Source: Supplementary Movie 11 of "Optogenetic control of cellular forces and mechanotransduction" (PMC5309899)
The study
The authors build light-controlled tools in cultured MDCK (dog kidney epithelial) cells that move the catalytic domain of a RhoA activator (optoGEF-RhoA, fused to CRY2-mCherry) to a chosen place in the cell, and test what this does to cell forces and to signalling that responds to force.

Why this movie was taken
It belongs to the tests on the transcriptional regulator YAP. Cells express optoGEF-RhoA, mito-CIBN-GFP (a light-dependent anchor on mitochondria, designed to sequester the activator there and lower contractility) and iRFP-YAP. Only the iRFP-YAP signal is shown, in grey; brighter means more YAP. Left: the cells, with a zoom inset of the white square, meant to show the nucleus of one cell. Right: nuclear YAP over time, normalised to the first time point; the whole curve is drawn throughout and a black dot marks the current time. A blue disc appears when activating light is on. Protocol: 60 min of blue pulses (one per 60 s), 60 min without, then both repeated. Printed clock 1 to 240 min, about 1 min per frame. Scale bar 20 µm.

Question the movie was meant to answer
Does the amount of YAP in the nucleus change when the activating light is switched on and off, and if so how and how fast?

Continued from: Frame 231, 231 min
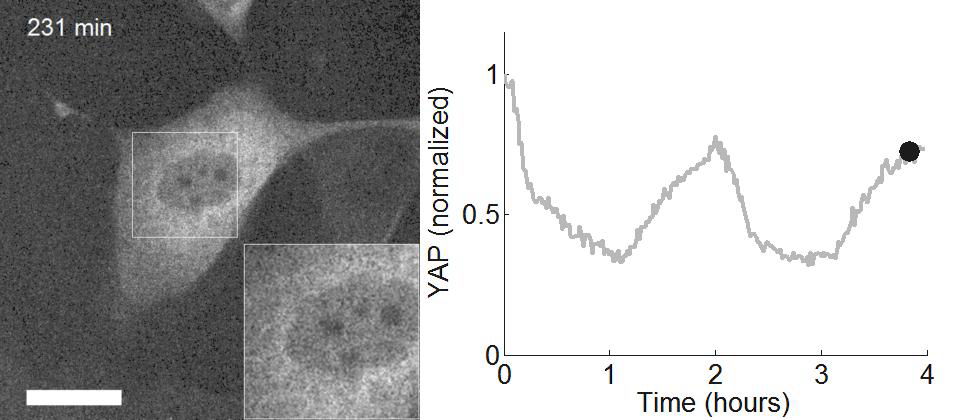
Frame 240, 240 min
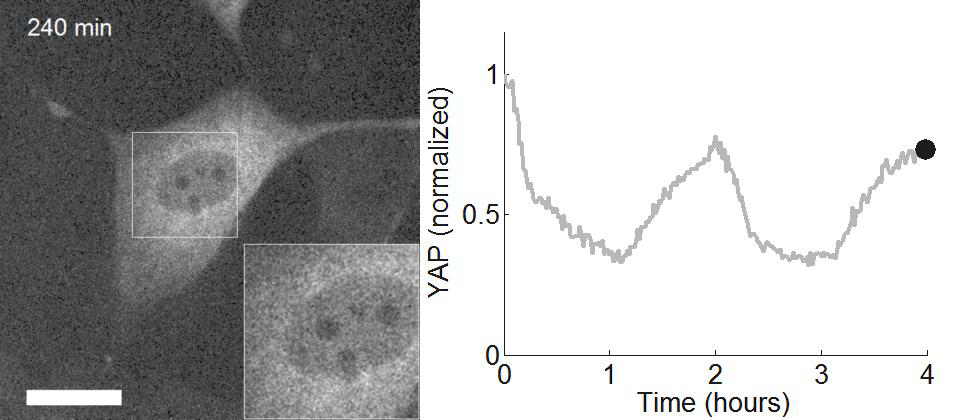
Nuclear YAP has nearly levelled off about an hour after the second light phase: the measurement wavers between 0.69 and 0.74 and ends near 0.73, barely above its value at 231 min. Import and export are probably close to balance again, though nine minutes is too short to prove a plateau. The endpoint matches the 0.74 or so reached after the same time in the first recovery, whose single 0.78 reading was within scatter, so two rounds of sequestration leave the same end state. Relative to the cytoplasm the nucleus regains nearly nine tenths of its starting ratio. The missing quarter of nuclear signal therefore probably reflects a thinner cell as well as incomplete rebuilding of tension. The nucleolus-like spots are sharp and the nucleus is still darker than the cytoplasm.

The cell's outline barely changes, and the detached tail remnant slips about 1 µm farther back from the body, so retraction has stopped.

Across both cycles, nuclear YAP falls to about one third under light, beginning within minutes, and returns to about three quarters in darkness after an 8-12 minute lag. The neighbour's nucleus emptied, refilled and began to empty again while it stayed in view. This supports reversible control of YAP through RhoA, but without force measurements the movie cannot show that tension is the link.

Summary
YAP shuttles continuously between cytoplasm and nucleus, and in other adherent cells RhoA-driven tension favours the nucleus. Here light should recruit the RhoA activator to mitochondria, away from the cortex; darkness should release it. After about five minutes of pulses, nuclear YAP fell steeply to 0.66 of its start by 13 min, then drifted to 0.36 by 61 min, while the central cell's free end spread and cytoplasm stayed brighter than the nucleus. In darkness it stayed low for 11-12 minutes, then climbed to about 0.74 by 120 min. The second light phase drove it down again, to a steady 0.32-0.40 from about 148 min. After this light ended, an eight-minute lag preceded recovery to about 0.73 by 240 min, while a tail detached. YAP's import-export balance probably follows RhoA activity through actomyosin tension. Activator position and force were not shown here, but companion movies of the same tool show mitochondrial recruitment within seconds, lower traction and thinning stress fibres within minutes, and release within about five minutes of darkness.

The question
Yes: nuclear YAP falls under light and returns in darkness, twice. Loss begins within 5-8 minutes and is largely complete in about 25-60; return starts after 8-12 minutes and reaches about three quarters of baseline within an hour. The movie answers direction and timing clearly for this cell: compare 1 with 37 min, 107 with 168 min, and 168 with 240 min. A neighbour's nucleus empties, refills and begins to empty again in step. Part of the amplitude is not export: the cytoplasm beside the nucleus also dims, by about a quarter in the first hour, as the cell spreads. The nucleus-to-cytoplasm ratio falls to about 40% of its start and recovers to 80-90%. Signal summed over the cell barely changes, so bleaching is a minor factor. The cause is answered only partly, because no force is measured. Light itself is an unlikely cause: in a companion movie, blue light that sends the same activator to the plasma membrane raises nuclear YAP by about 40%.

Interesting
First, YAP return lags light-off by 8-12 minutes, although the activator leaves mitochondria in about five and fibroblast YAP1 can cross the nuclear envelope fast enough to rebalance within minutes (PMC6035388). Rebuilding of stress fibres and adhesions, which takes about ten to twenty minutes in companion movies, may set the pace. Confidence is moderate; image actin, vinculin and YAP in the same cell.

Second, spread area does not set nuclear YAP here. YAP fell while the cell spread by about half, then doubled in the first dark period with area almost unchanged, and rose in the second as area shrank. Much of the flank's inward sweep before that happened under light at constant YAP. In fibroblasts, cell stretching accompanies rising nuclear YAP (PMC6035388). Contractility may override area. Confidence is moderate for the pattern, low for the cause; hold shape fixed on micropatterns, and test whether myosin inhibition blocks the dark return.

Third, nuclear shape did not follow YAP. A notch about 1 µm deep persisted through the first loss, floor and return, and the nucleus's projection widened by 15-20% in the second light phase while YAP left, although nuclear flattening is linked to import in other work. Confidence is moderate that shape and YAP level separate; image lamin in three dimensions and measure YAP import and export by photobleaching.

